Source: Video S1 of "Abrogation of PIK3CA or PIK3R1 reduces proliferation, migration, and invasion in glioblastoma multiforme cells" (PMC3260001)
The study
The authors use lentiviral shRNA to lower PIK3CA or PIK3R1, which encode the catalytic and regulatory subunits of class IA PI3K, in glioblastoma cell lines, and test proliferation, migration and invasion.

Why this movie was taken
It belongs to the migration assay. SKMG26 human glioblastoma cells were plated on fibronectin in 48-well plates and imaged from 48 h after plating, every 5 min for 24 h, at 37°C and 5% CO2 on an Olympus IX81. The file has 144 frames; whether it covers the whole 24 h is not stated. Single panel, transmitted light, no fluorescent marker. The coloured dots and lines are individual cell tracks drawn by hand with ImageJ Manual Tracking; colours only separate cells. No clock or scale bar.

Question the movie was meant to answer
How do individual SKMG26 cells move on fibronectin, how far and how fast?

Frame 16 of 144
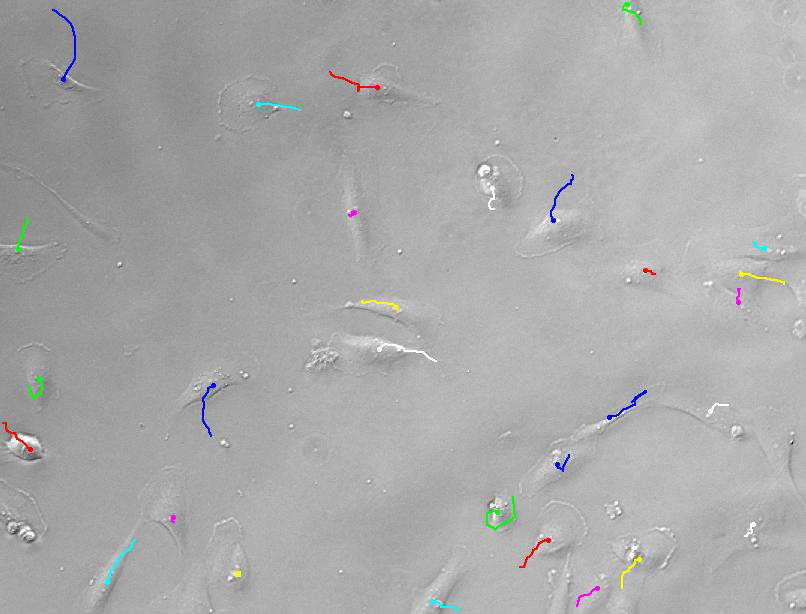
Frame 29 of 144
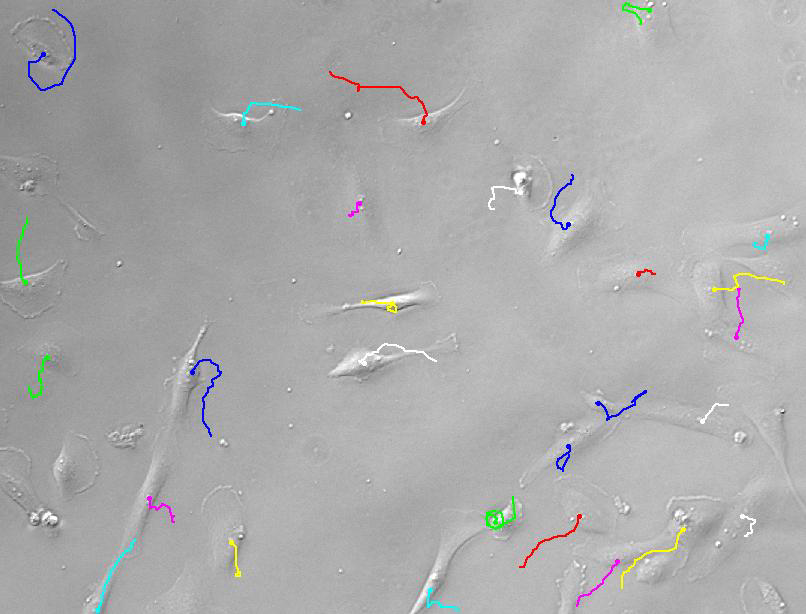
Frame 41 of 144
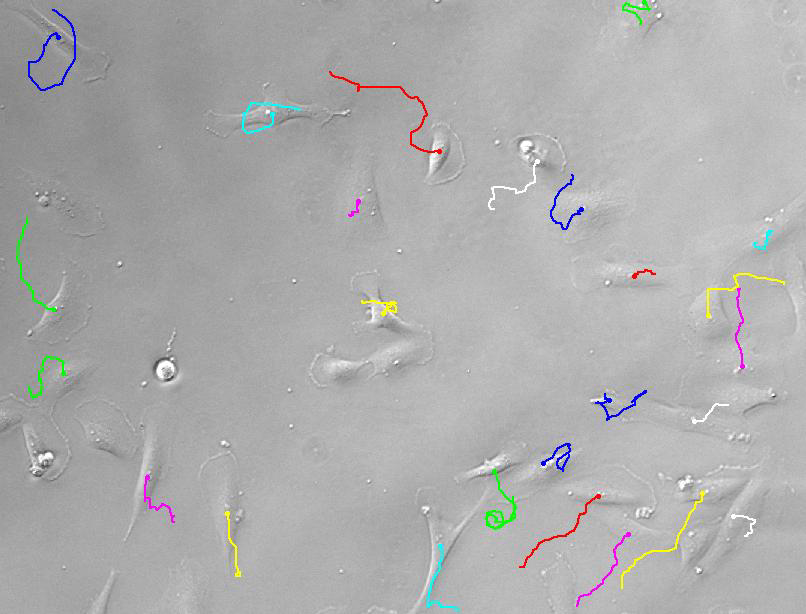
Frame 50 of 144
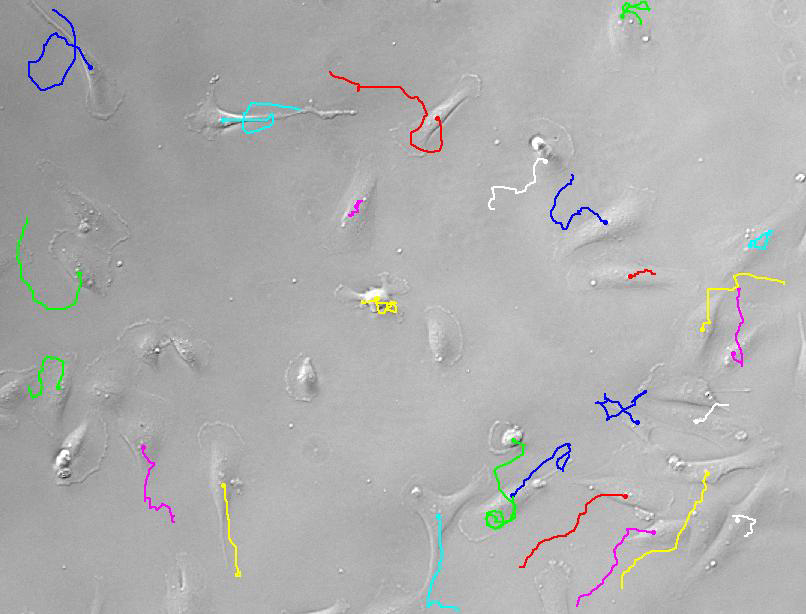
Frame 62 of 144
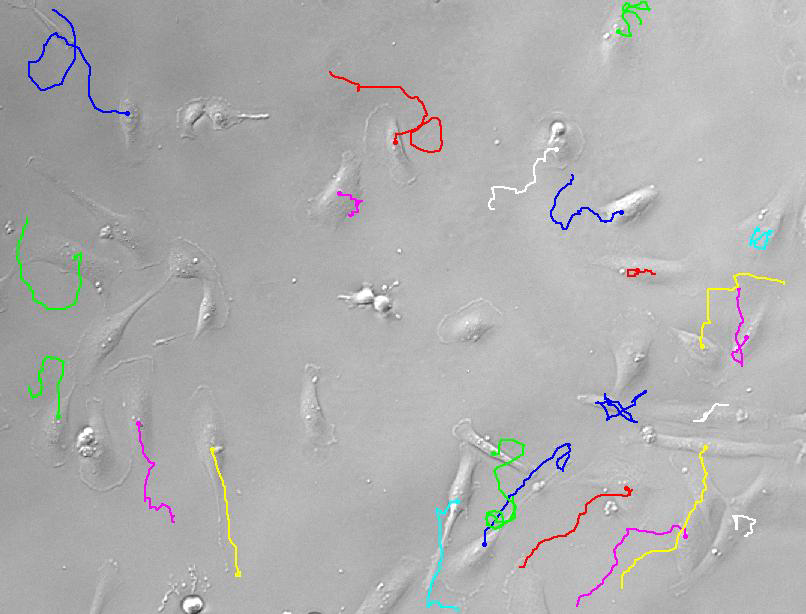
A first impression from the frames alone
A cluster of bright bodies rides on one motile cell and is then apparently handed to another. Seen: from about frame 13 to 66, three or four bright spheres move with an untracked fan-shaped cell. Around frames 70-82 that cell meets the tracked lower-left cell and moves off without them. The cluster then follows the tracked cell one way (about 90-106) and back again (about 115-131), and stays close as it divides; at 142 a beaded strand seems to link them. Both carriers later divide (about 111-115 and 142-144). Established: living cells can bind and engulf apoptotic bodies. Inference: this may be adhesion or slow efferocytosis of dead-cell remnants, with contact transfer and no obvious block to division. The earlier note called it only debris beside a cell.

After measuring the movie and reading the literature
Bright debris changes carrier between moving tumour cells
In one film, a clump of three or four bright bodies, possibly the remains of a dead cell, is dragged by one crawling brain-tumour cell, goes on with a second cell after the two touch, and lies outside that second cell when it rounds up to divide.

First, what could not be tested: no death marker, engulfment dye or z-stack exists for this movie, and the displacement correlation came out no clearer than its shifted controls in two of three windows. The clear handover is one event, 1 cluster in 1 movie, with 0 clear repeats in 5 others.

In the lower left of the field a clump of three or four bright, round bodies behaves as cargo. It comes in from the left edge at about frame 7 with an untracked, fan-shaped cell and stays with it until about frame 73. When the cell retracts, the clump jumps with it by 17 to 24 pixels in a frame, which points to attachment. The background does not drift.

At frames 73 to 84 the first cell moves right while a second, hand-tracked cell comes down from above. The clump lies at the first cell's trailing end and at the edge of the second. The first cell leaves: its distance from the clump rises from 33 to 169 pixels by frame 102. The second cell closes from about 46 to 21 pixels and keeps that distance as it moves left and later back right, though the clump also shifts around it. The distances and the frames carry the claim; the observation is confirmed.

The interpretation is only partly supported. When the second cell divides (frames 139 to 143) the clump is outside it, on a beaded strand. Such strands trail other dividing cells here, so this is an ordinary retraction fibre. Surface adhesion of dead-cell remains with passive change of carrier fits best, but dead-cell origin, adhesion and passivity are inferred. Brief uptake by the first cell cannot be excluded. The first cell had lost the clump before it divided, so 'no block to division' adds little.

Riding debris was seen on a second cell of this movie and in three of five others. In one, a ball stays on through a division and continues with one daughter; it may later pass to a neighbour, which is not settled.

The source paper's migration text and Figure 6 report speed and distance only; supplement s001 shows pathways. The nearest opened paper shows retinal glia passing dying cells to neighbours; astrocytes that hold corpses and amoebae that drag and lose particles are also in print. What is left as new is one such change between crawling glioblastoma cells: a new case of a known kind, of modest interest.

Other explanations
1. Slow or incomplete engulfment by A, then release and capture by B: about 15%. For: the bodies overlie A at 55-72. Against: no visible vacuole or digestion, and the bodies are outside B at 140-143. Needs a z-stack or engulfment dye; not available.
2. Active exchange or tug between A and B, as in retinal glia: about 7%. For: both cells touch the cluster at about 73-84. Against: no cup or pulling process is seen. Needs a membrane label; not available.
3. Vacuole-rich part of one cell, or a living rounded cell: about 2%. Against: A leaves without it, and it neither spreads nor divides in about 136 frames.
4. Chance proximity or floating debris: about 1%. Against: the cluster travels about 590 px while the background stays still, and reverses with B.
5. Beaded strand as a special tether: unlikely. Similar beaded strands trail other mitotic cells without debris, so it is an ordinary retraction fibre.

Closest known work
Nearest: PMC10820749 (opened by keyword): zebrafish retinal Müller glia pass dying cells to microglia, wrestle for them and pass cargo laterally to neighbouring Müller cells. Same: dead-cell cargo goes from one cell to another on contact. Differs: glial phagocytes with cups, in tissue, live reporters. Left as new: one such change of carrier between crawling glioblastoma cells in culture, with no engulfment seen.
PMC6364505 (opened by keyword): crawling Dictyostelium pick up particles on contact by nonspecific adhesion (24 of 44 collisions), drag them and may lose them. Same: adhesive carriage and loss. Differs: amoebae, synthetic particles; no cell-to-cell handover in the passages read.
PMC3312890 (opened by keyword): cultured astrocytes adhere to dead cells and gather them; many stay merely attached at day 1 and engulfment is slow. A neuron can pull in a corpse that an astrocyte later collects (their Video S5). Same: slow attachment, and corpses changing hands. Differs: non-migrating astrocytes, eventual engulfment.
PMC10276914 (search opening only, not opened): astrocytes take up neuronal corpses and spread tau to neighbours. Differs: molecular spread rather than whole bodies.

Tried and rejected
Two automatic readings of B's track dot locked onto fixed points of the drawn line; their B distances and correlations (about zero after contact) were discarded and replaced by a check, whose dot positions agree with the frames. Displacement correlation was set aside as decisive because circular-shift nulls were as high. Engulfment as the main reading was rejected on the mitosis frames. 'No block to division' carries little weight: A had already lost the cluster and B left it outside. Tracking of balls in the other movies and a static-speck control returned no output, so the repeat rests on viewed frames. The frame interval is uncertain: 144 frames would be 12 h at 5 min or 24 h at 10 min. Which cell line condition this file shows is also unsettled.

